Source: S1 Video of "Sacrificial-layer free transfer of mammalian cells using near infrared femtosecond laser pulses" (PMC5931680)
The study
The authors print living mammalian cells by focusing a near infrared femtosecond laser pulse (1030 nm, 450 fs) just beneath cells floating at the surface of a hydrogel reservoir. The pulse makes a cavitation bubble that ejects a jet of gel and cells onto an acceptor dish. They test how cells fare after this transfer.

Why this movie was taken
To follow transferred cells over a long period. The cells are mouse skin melanoma B16F1 cells, from a reservoir of histopaque with 0.2% alginate, landed on a dish coated with about 100 µm of Matrigel. The matching figure shows cells from one single droplet printed at 5.4 µJ; the movie is probably the same droplet, but this is not stated outright. Single panel, greyscale light microscopy on an inverted microscope at 37°C; no fluorescent marker is mentioned for this movie. The first image was taken immediately after transfer; culture medium was gently added after 15 min. One frame every 20 min, printed clock 00:00 to 42:40 h. Scale bar 50 µm.

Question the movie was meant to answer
How do the cells behave over the roughly two days after laser transfer, and is there any sign of lasting harm?

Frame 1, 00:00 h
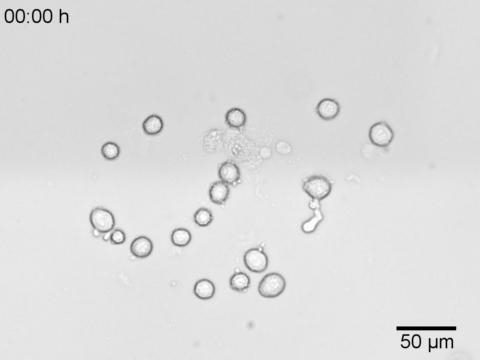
B16F1 melanoma cells normally grip matrix through integrins, push out actin-driven lamellipodia, crawl and divide; related B16 sublines double in culture roughly every 17 to 24 hours [PMC3750233]. Matrigel offers them laminin and collagen IV, so it should let them resume all of this. Here about 17 cells have just been thrown onto it by a laser-driven jet, which exposes membrane and cytoskeleton to sudden shear and impact. The experiment asks whether they can still adhere, move and proliferate afterwards, since a cell may survive the landing yet fail later.

At this moment the cells are still in their suspended state: nearly all are round, 12 to 23 µm across, with smooth, sharply refracting edges and no lamellipodia. That suggests intact membranes and a contracted cortex, though shape alone cannot prove viability. Some carry small surface blebs, and one has a long, bright, lobed extension, probably membrane pushed out where the cortex gave way, or a fragment of another cell. In the middle of the group lie granular, low-contrast remains and pale, swollen ghosts, probably cells that lysed. The jet or the landing could have killed them, but they may also have been damaged in the reservoir beforehand; this frame cannot separate these.

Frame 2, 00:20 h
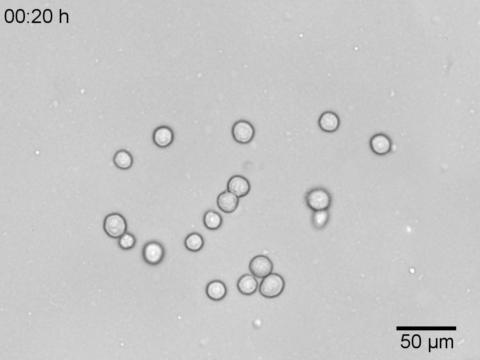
All 17 cells are still present after the medium was added at 15 min, but none has begun to spread. They remain spherical with no lamellipodia, so any grip on the Matrigel is still weak or early. That is unremarkable, since spreading on matrix often takes an hour or more.

The cell surfaces have become smoother: oval cells are rounder and most small blebs have gone. Probably the actomyosin cortex has re-formed beneath the membrane and pulled the blebs in, which takes only minutes, though some "blebs" may have been loose debris rinsed away. The lobed extension has shortened to a compact bud against its cell, through retraction, rounding of a fragment or partial loss.

The lysed remains and ghosts have largely disappeared, probably washed off or out of focus, which fits their being unattached. The cells shift together by about 9 µm on average and draw in evenly by about 5%, closing three into a cluster, while each departs from this common motion by only about 2 µm. Such uniform movement without protrusions is passive, not crawling: the residual gel or liquid moved, and part of it may be the dish itself being displaced when medium was added.

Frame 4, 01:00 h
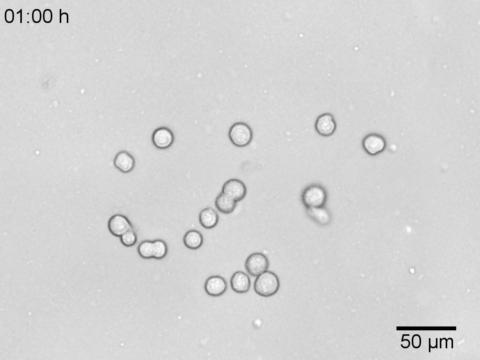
One melanoma cell very probably divides, the first sign that the machinery of proliferation survived the transfer. The bright, rounded cell near the left-hand pair is single at 00:20, about 17 µm wide. By 00:40 two cells of about 14 and 13 µm, joined at a narrow waist, lie in its place, and by 01:00 they press together along a broader contact. Their combined volume matches that of the single cell, as is known for daughters at the end of cytokinesis [PMC2198941]. Each is clearly narrower than the cell they replace, so two stacked cells tipping apart fit poorly, although the single cell was slightly out of focus at 00:20 and chromosomes are not seen. Mitosis typically takes about an hour, so this cell was probably already committed to dividing, or in mitosis, when the pulse struck.

The central pair also tightens its contact, perhaps through adhesion, while the triplet's smallest cell loses contact with its neighbours. A few isolated cells gain slightly angular or notched outlines, probably early cortical activity, but none has a lamellipodium. Cells around the group shift a few micrometres inward together, which favours movement of residual gel or liquid over individual crawling. The blurred bud swings around its cell, so it is only loosely held.

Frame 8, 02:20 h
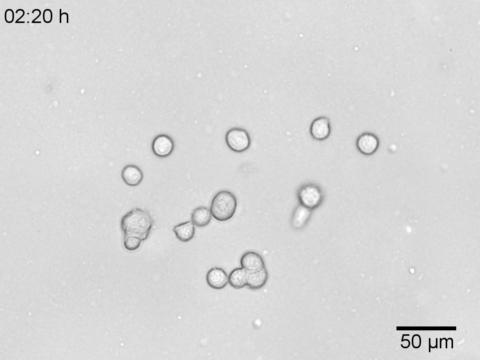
The cells have become visibly active, mainly by binding one another. The central pair rounds from a dumbbell into one oval of about 21 × 25 µm, close to the combined volume of two cells. This is probably compaction, with cadherin adhesion and cortical actomyosin flattening the contact, though stacking, engulfment or fusion could look the same. The left-hand pair and the doublet also merge into one mass, and the lower triplet closes up again. The doublet's internal boundary fades just as that of other pairs does, so its daughters probably compact like any neighbours.

The first clear protrusions appear on the left-hand pair: a faint tapering extension shows at 01:20, another at 02:00, and by 02:20 the mass has a frayed edge. The right-hand cell's bud lengthens into a blurred rod of about 24 µm at 01:20 and 01:40, then shortens again by 02:00, which suggests an active process above or below the focal plane. So some cells have working actin and contractility.

The isolated cells remain round but move about 5–13 µm inward. A small particle roughly 90 µm outside the group moves inward by about 4–5 µm over the same time, so the gel itself is probably moving, either drawn in by the contracting cells or still settling.

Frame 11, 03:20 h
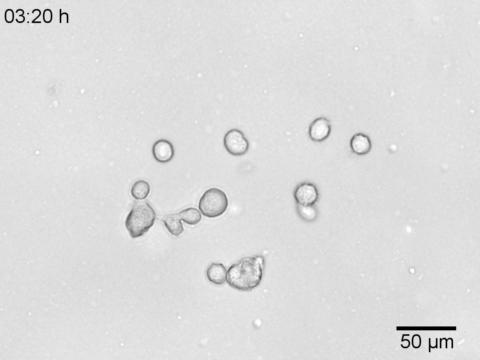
The melanoma cells now turn their protrusive machinery outward and begin to pull on their surroundings. The left-hand mass stays rounded at 02:40, pushes a thin, fan-like sheet toward the central chain by 03:00, and is diamond-shaped by 03:20, with its small bud absorbed into the outline. This is the first convincing lamellipodium-like protrusion, so actin polymerisation has survived the transfer at least here. The round cell above it moves in by about 14 µm until the two touch, starting before any contact is visible. Traction through soft Matrigel could explain that, or a process too thin to see. The end cell of the chain also bends and points toward the mass.

The lower triplet compacts into one mass by 03:00, then grows a ragged projection, perhaps a bleb or early protrusion. Its granular texture might signal stress, but overlapping cells would look similar. The central pair is now nearly spherical with no visible boundary, which makes fusion or engulfment somewhat more plausible. The isolated cells remain mostly round, so recovery is uneven.

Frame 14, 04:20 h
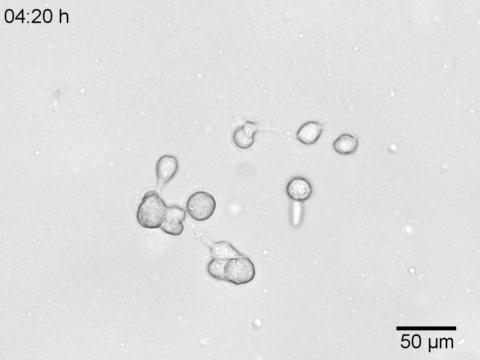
The isolated melanoma cells now break symmetry too, so recovery is no longer confined to the clusters. The round cell above the left-hand mass becomes pear-shaped between 04:00 and 04:20, with a tapering process reaching the mass. The upper middle cell goes from a notch to a ruffled bud, then sends a faint thread toward its neighbour, which becomes pointed as the gap narrows. The particle in the gel outside the group moves about 5 µm inward in this hour, faster than before, just as these processes appear. That favours cells pulling on soft Matrigel over settling gel, although one particle cannot map the gel and threads could also join cells directly. On other soft gels, cells respond to one another through such matrix deformation without touching [PMC8077938].

The lower triplet takes in the round cell beside it: by 04:00 three bodies stand out where four cells met, the largest about 23 µm wide and so probably two tightly overlapped. By 04:20 one sends a branched-tip process toward the central group. Overlap therefore explains its earlier granular look better than stress. The left-hand mass takes in the small cell above it and draws in the chain. The central sphere stays smooth and unspread. The right-hand cell's blurred bud is a rod at 03:40, gone at 04:00 and a rod again at 04:20, so it is probably an active process that extends and retracts.

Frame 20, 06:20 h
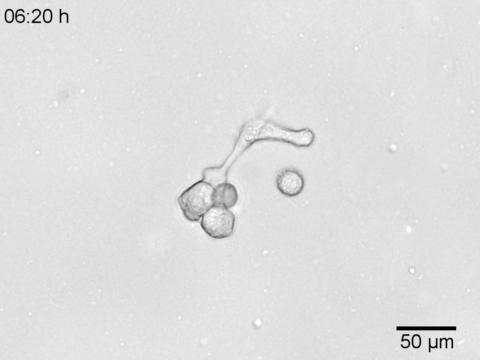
The melanoma cells are gathering into one connected cluster, mostly by reaching out, joining and contracting. The lower group's process touches the left-hand mass by 04:40, then shortens as the two draw together and the lower group compacts. The two upper right cells join. The pear-shaped cell sends a second process toward the upper middle cell from 05:00; a thin strand links them by 05:40 and has thickened by 06:20, perhaps as cell bodies spread along it.

Outlying masses move roughly 30–45 µm in two hours, and contact precedes the strongest shortening. This favours actomyosin pulling along direct cell–cell links. The particle in the outlying gel moves only about 6 µm inward meanwhile, so the gel does not simply carry the cells in, but it is being drawn along, as expected if the processes also anchor in Matrigel.

The central sphere never protrudes; it seems carried in, and looks smaller and darker, from shrinkage, defocus or overlap. The one isolated cell stays round: its rod has become a faint stub by 04:40 and is gone by 05:00, but its edge facing the upper cells is frayed by 06:20, so its surface is still active. Motility has clearly recovered in many cells; no further division is visible.

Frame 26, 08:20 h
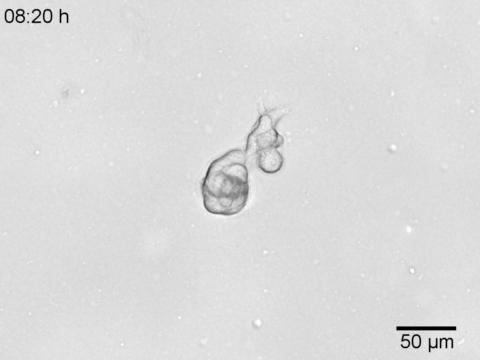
The melanoma cells are now building a three-dimensional aggregate instead of spreading singly over the Matrigel. The left-hand mass and lower group compact by 07:00 under one outline, now about 39 × 55 µm, whose internal boundaries keep rearranging. Cells are probably climbing over one another, with cell–cell adhesion and cortical tension outweighing their grip on the matrix. The dark sphere disappears from the edge after 07:20; it may be enclosed, overlain or engulfed, and its viability is unknown.

The strand to the upper cells thins to a thread at 07:00 but holds. One upper cell then becomes a spindle with fine fibres splaying from its far end, probably anchored in Matrigel, which would let it pull against the matrix. Its partner shortens and both pack closer.

The last isolated cell keeps a round body but is not inert: its edge toward the upper cells is fringed with fine projections at 06:40 and 07:00, before any contact, and at 07:40 thin processes bridge the gap. It then closes quickly and touches the upper cells by 08:00, so it probably reaches out and is pulled in, perhaps from both sides. No division is evident.

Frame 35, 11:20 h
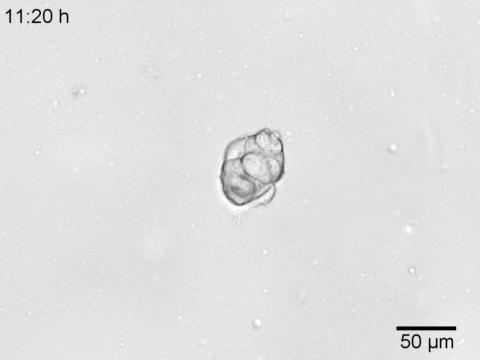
The melanoma cells complete their gathering: the two linked masses join into one compact aggregate. The joined outline was lobed and about 90 µm long with its fibres at 08:20, and by 11:20 it is a smooth-edged body of about 53 × 65 µm. The larger mass does much of the moving, while the smaller upper group shifts less, as expected if its splayed fibres anchor it in Matrigel. The particle in the outlying gel moves about 8 µm inward over the same three hours, further evidence that the contracting cells pull on the matrix. The last round cell is incorporated too, so it does adhere.

Around 09:20 the surface cells are busiest. An 18 µm sphere bulges from one side; at 09:40 two bright bodies of about 12 µm lie there instead, with little more than half its volume, and by 10:00 only a sliver remains, so retraction fits better than division. At the upper tip an hourglass-shaped body stands beside a thin fibrous process at 09:20. Its outer half gives way to a thin, clear sheet by 09:40, and two small round cells lie beneath at 10:00. This could be cytokinesis, but a large protrusion above overlapping cells is as likely. Later, protrusions shorten and the outline tightens, probably through cadherin adhesion and cortical tension, although a thin crescent-shaped flap persists.

A smooth, dark sphere of about 20 µm stands out in the lower part at 08:40 and 09:00 and may be the formerly lost central sphere, now enclosed or overlain.

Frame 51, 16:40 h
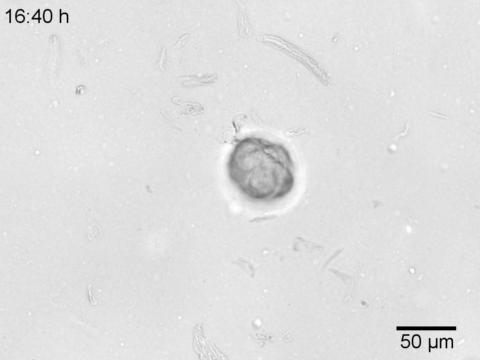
The melanoma cells keep remodelling their aggregate from within, and it rounds up into a compact spheroid. One cell inside it probably divides, a sign that cycling continues after gathering. A clear oval body of about 20 × 28 µm at 11:20 is pinched like a dumbbell at 11:40, and by 12:00 two round bodies of about 17 and 15 µm lie in its place, with roughly three quarters of its volume. The waist sits where a cleavage furrow would, though overlapping cells could mimic it and chromosomes are not seen.

By 13:00 the inner cells have rearranged and the crescent-shaped flap is no longer visible, probably drawn in. A lobe bulges at 14:00 and no longer stands out by 15:00, so the cortex is still active. Cell–cell adhesion and cortical tension probably minimise the surface: the outline goes from 53 × 65 µm to about 52 × 55 µm, with no clear growth.

The darkening and halo from 14:20 reflect a focus or height change, not cell death: the outlying particle sharpens just as the spheroid blurs. Fibrous fragments change place between frames, probably drifting Matrigel, alginate or other debris, not cells.

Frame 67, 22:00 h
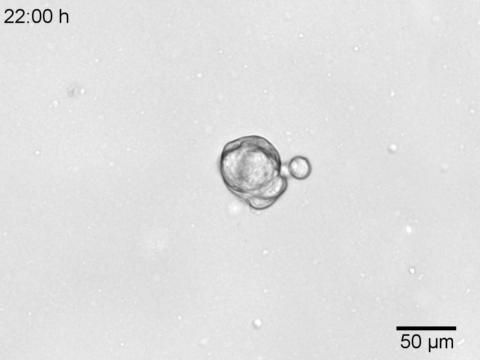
The melanoma spheroid stops simply rounding up, and its surface cells begin to loosen. One round body stands out inside its edge at 17:40 and bulges at 18:20. By 19:20 this side carries overlapping, smooth, clear lobes. By 20:20 another lobe covers the opposite side of a core that stays nearly spherical, so only the outer layer seems to be changing. Lobes still present at 21:00 outlast ordinary blebs, which usually retract within minutes. They are probably whole cells sliding over the core, though repeated large blebs could look similar. Later the far-side lobe flattens back.

A cell now comes free. A blurred bulge shows at the edge at 21:00, two out-of-focus round bodies lie there at 21:20, and by 21:40 the larger is a sharp, smooth sphere about 18 µm wide just outside the mass, with a small bright body in the gap. It probably came off the upper or lower surface. Letting go of neighbours by migrating, rounding for mitosis or being extruded would fit; no division is visible.

The outlying gel particle eases back outward by about 6 µm, so the compact spheroid probably pulls on its matrix less than the gathering cells did. The core regains its clear, textured look as the halo fades, supporting the earlier focus explanation over cell death.

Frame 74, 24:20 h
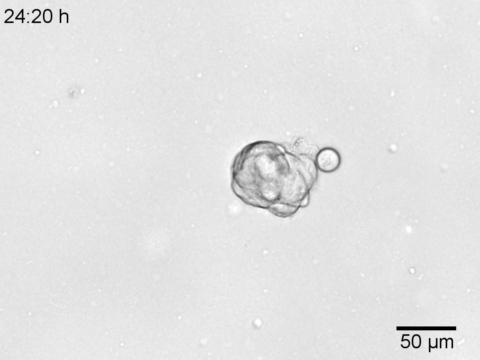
The melanoma aggregate keeps loosening and starts to shift as a unit, its outer cells extending on one side while the other draws in. Clear lobes spread from the core toward the free sphere, reaching about 25 µm further by 24:20. On the far side a lobe stretches by 23:20, tapers to a small tip by 24:00, then retracts. Surface cells are probably crawling over the core and pulling it along, since these lobes persist and change shape over hours, unlike simple blebs. The broader outline, about 64 × 72 µm, more likely reflects this spreading than added cells.

The sphere repeatedly touches and leaves the mass, moving along its edge without flattening. It stays round for over two hours and does not divide, making mitotic rounding less likely; a poorly adherent or extruded cell fits better, its viability unknown.

A faint granular veil appears beside the upper lobes, possibly a thin protrusion, shed membrane or debris. It alone does not show cell death.

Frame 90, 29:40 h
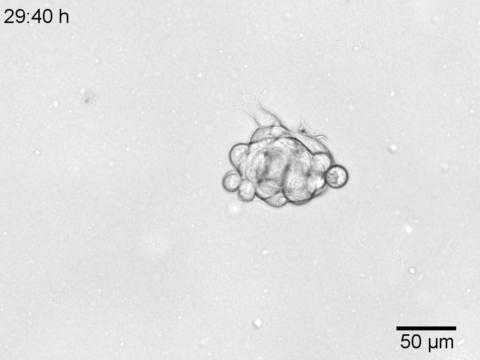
The melanoma aggregate opens up into distinct rounded cells, after briefly drawing in its lower lobe around 26:00. A lobe swells on the far side from the free sphere by 27:00, and from 28:00 several lobes ring the mass. The upper one persists to 29:40, favouring weakly bound cells over transient blebs. The core also splits into two bodies along a cleft, so my view that only the outer layer was changing no longer holds.

Between 29:20 and 29:40 a lobe of about 20 µm is replaced by two touching spheres of about 15 µm. Their similar size and plausible combined volume make this a good candidate for division. No furrow is caught, but a furrow can come and go between frames; two overlapping cells could also have separated.

Fine fibres fan from the upper edge, faint at 26:00 and longer later. The outlying gel particle, still since 22:00, now moves about 14 µm toward the aggregate, mostly after 26:00, so the fibres are probably anchored protrusions through which cells pull the Matrigel again. The free sphere slides along the edge and from 28:00 carries dark granules inside, perhaps from stress or focus; it remains undivided.

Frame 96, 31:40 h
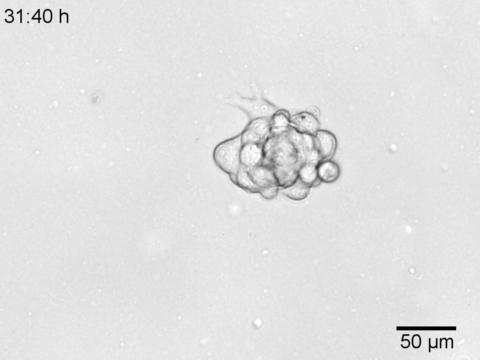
The melanoma cells loosen further and push outward while the aggregate holds together. The two touching spheres do not stay separate: by 30:20 both have flattened into one broad, clear lobe. Newly divided daughters can respread this quickly, but the spheres could also have been bulges of one cell, so division becomes less certain. On the opposite side a large smooth lobe swells at 30:20, and two lobes with a cleft between them occupy its place from 30:40 onward. This is another possible division, again without a visible furrow, though a hidden neighbour could have emerged.

From 31:00 one lobe lengthens steadily into a blunt cone, probably a cell crawling outward. The cleft in the core disappears as rounded bodies rearrange around a narrower textured centre, so the core had not split permanently. The fibres splay wider and the mass shifts about 10 µm toward them, while the gel particle on that side moves about 6 µm toward the mass. Cells and matrix approaching each other is what pulling through anchored processes would produce, and drift of the whole gel would not. The free sphere remains round and undivided.

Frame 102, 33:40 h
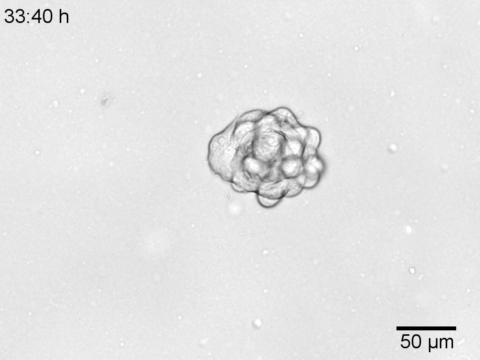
The melanoma cells draw their processes back in and pack more evenly, so the aggregate rounds from about 107 × 77 µm to 98 × 85 µm. The splayed fibres shorten from 32:20, leave a pointed lobe at 32:40 and are gone by 33:00. That favours retracting cell processes over Matrigel strands. The crawling cone likewise becomes a broad, granular flap, probably one or more cells spreading beside the core. The outlying gel particle still moves about 8 µm inward, so the matrix is still pulled after the fibres go, probably by this flap.

Two cells are division candidates. A bright cell near the cone, about 18 µm wide, is replaced at 32:00 by a figure-eight of two partly overlapping bodies of about 14 µm, notched between them, a fair volume match and a shape that suits late cytokinesis. A smooth 25 µm sphere bulges out at 32:40, with smaller round cells there by 33:00. Their volume fits less well, so a retracted giant bleb or rearranged cells remain plausible. Chromosomes are not resolved in either.

The free sphere is drawn against the edge by 33:00 and partly overlapped by its neighbours, but it keeps its own round, bright outline and does not spread. Many rounded cells now stand out, but overlap prevents a count, and a new clear lobe at 33:40 shows that the surface remains active.

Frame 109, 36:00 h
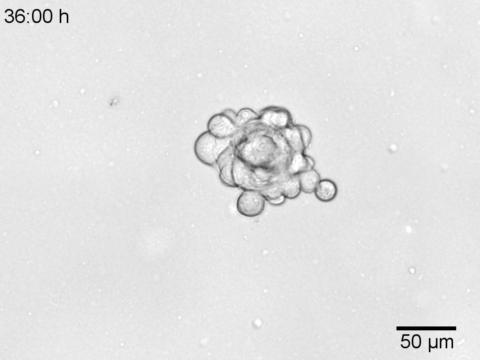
The melanoma cells reverse their even packing: surface cells round up and bulge outward while the textured core stays together. The clear lobe noted at 33:40 grows over two hours into a granular sphere about 23 µm wide, sliding along the edge, so it is probably a whole cell and not a bleb. The broad flap stays spread until 35:40, then within 20 min gives way to two spheres of about 22 and 28 µm. Spread cells probably lost grip and cortical tension rounded them, though the larger, clear sphere could be a swollen cell or giant bleb. The gel particle on that side agrees: it moves about 9 µm inward until 35:20, then creeps back about 1.5 µm by 36:00, as if the pull on the matrix slackened.

On the opposite side the free sphere works loose again and by 36:00 stands as the outermost cell, still about 19 µm wide. It carries a dark central mark at 34:00–34:20; because this cell already held dark granules, a granule clump or overlapping edge is likelier than a metaphase plate, and it does not divide. Rounding alone cannot separate mitosis, weakened adhesion and stress, but no lysis is evident.

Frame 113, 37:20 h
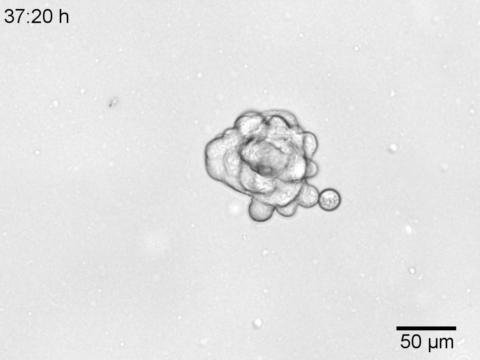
A melanoma cell beside the core probably divides, another sign that cycling continues. The larger body, which came from the flap that stayed spread until 35:40, is a smooth, clear sphere about 26 µm wide at 36:20. By 36:40 a straight boundary crosses it and notches its outline, leaving two lobes of about 22 × 15 and 17 × 20 µm, as a cleavage furrow would. Together they hold roughly three quarters of its volume, and the neighbouring bright cell remains separately visible, so it did not simply supply the second lobe. By 37:00 they have flattened against the core into one broad lobe in which the boundary is hard to follow, as daughters often respread. Rounding, splitting and respreading over about an hour fit mitosis better than the swollen cell or giant bleb I suggested, though chromosomes are not resolved and a hidden cell could still have emerged.

The lower sphere becomes partly enclosed by a broad lobe, as surface cells tighten their contacts. The outermost cell, the sphere free since 21:40, stays round, about 19 µm wide, grows more granular and does not divide, perhaps from stress or vacuoles; its outline remains intact.

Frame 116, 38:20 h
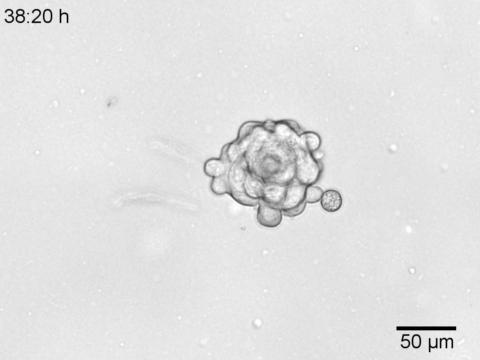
The melanoma aggregate's smooth side, opposite the outermost cell, breaks up into separate rounded cells. A broad lobe there shows one round cell within its edge at 37:40. By 38:00 two bodies about 14–16 µm across bulge outward, and both persist at 38:20. Weakened contacts and cortical tension probably let cells that had been spread together round up. Division is possible, but the lobe already looked multicellular and no furrow appears.

Elsewhere the surface remodels unevenly. One oval lobe rounds up and another is drawn in, so adhesion still holds the mass together while individual cells change shape.

The outermost cell becomes coarsely granular and slightly smaller, about 18 µm across. It has been round, unspread and undivided since it came free around 21:40, some 17 hours ago, and has held granules since about 28:00, so a slow vacuolation or degeneration is now the likeliest reading, though its outline stays intact. It left a spheroid that had first recovered adhesion, so laser damage need not be the cause. The two pale streaks appearing beside the aggregate at 38:20 are unattached, so they are probably drifting fibres rather than cell processes.

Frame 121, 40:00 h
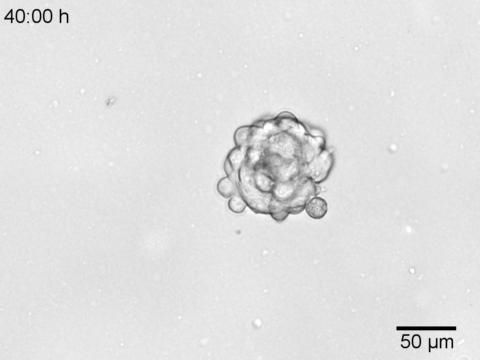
The melanoma aggregate draws in its outlying parts and packs more roundly, while its surface cells keep rearranging. The small clear body bridging to the granular outermost cell shrinks from 38:40 and is almost gone by 40:00, and the granular cell moves about 14 µm to sit against the mass. A retracting neighbour probably pulled it in, though the aggregate also shifts several micrometres and could simply have closed the gap. Its approach therefore does not show that it recovered: it stays round, granular and about 18 µm wide.

The large lobe on the lower edge shortens steadily, probably through cortical tension and cell–cell adhesion. The two round cells on the opposite side from the granular cell instead slide along the edge, staying separate and unflattened, so they are attached but weakly spread. Round bodies become clearer within the core, from cell movement or focus. No division is evident.

The pale streaks are gone by 38:40, supporting drifting debris.

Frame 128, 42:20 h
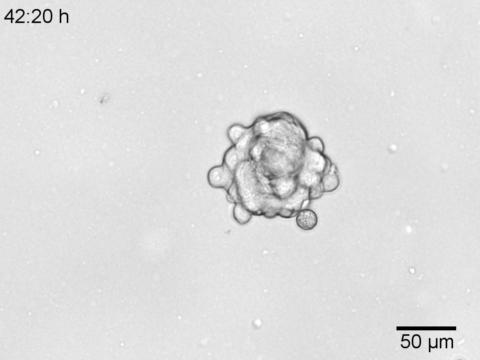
A melanoma cell on the side nearest the granular cell probably rounds up, divides and starts to respread. The broad, rough-edged lobe there bulges at 40:20 and becomes a bright, smooth sphere of about 21 µm by 40:40. By 41:20 a round cell of about 17 µm sits in its place beside a clear body carrying a small bleb, and by 42:20 both have settled against the mass with a ragged edge. Rounding, replacement and respreading within two hours, with surface blebbing, would suit mitosis. The second body merges with its neighbours, though, and no furrow or chromosomes are seen, so rearrangement remains possible.

Elsewhere, the pointed lower lobe flattens into the outline while cells on the opposite side stand out further, so adhesion and cortical tension still compete. The granular cell slides about 13 µm along the edge, still round, coarse and undivided. This suggests it is carried or loosely attached, not recovering. No lysis is evident.

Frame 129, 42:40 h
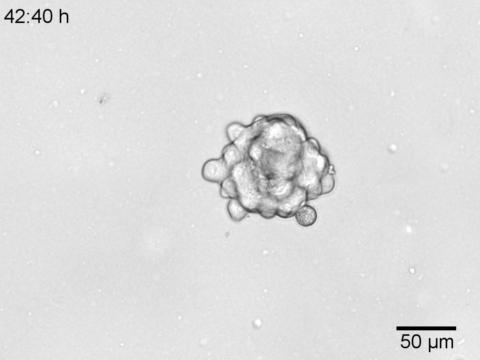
The melanoma aggregate is still remodelling unevenly as the movie ends. On the granular cell's side, the ragged lobe draws in by about 4 µm and the small cell above it flattens, probably through cortical tension and firmer cell–cell contact. A few bright granules stay at its edge, perhaps blebs or shed fragments. On the opposite side, the most prominent round cell moves about 5 µm further out on a longer neck, and the cells along the bottom edge stand out more separately. The granular cell shifts about 3 µm closer, still round and about 17 µm wide.

Over 42 h, most cells recovered adhesion, contractility and motility. Since 16:40 the aggregate has widened from about 52 × 55 to 111 × 90 µm, lobes included. The 17 cells that landed had a volume of roughly 43,000 µm³, which over the present area of about 7,500 µm² would make a sheet only 6 µm thick. Rounded cells of 15–20 µm overlapping in several layers need much more material, so loosening and flattening alone cannot explain the expansion. Growth with proliferation very probably contributed, in line with the division candidates, although swelling or gaps could add some volume. Apart from early lysis and one probably failing cell, lasting harm is not evident, but without untreated cells subtle damage cannot be excluded.

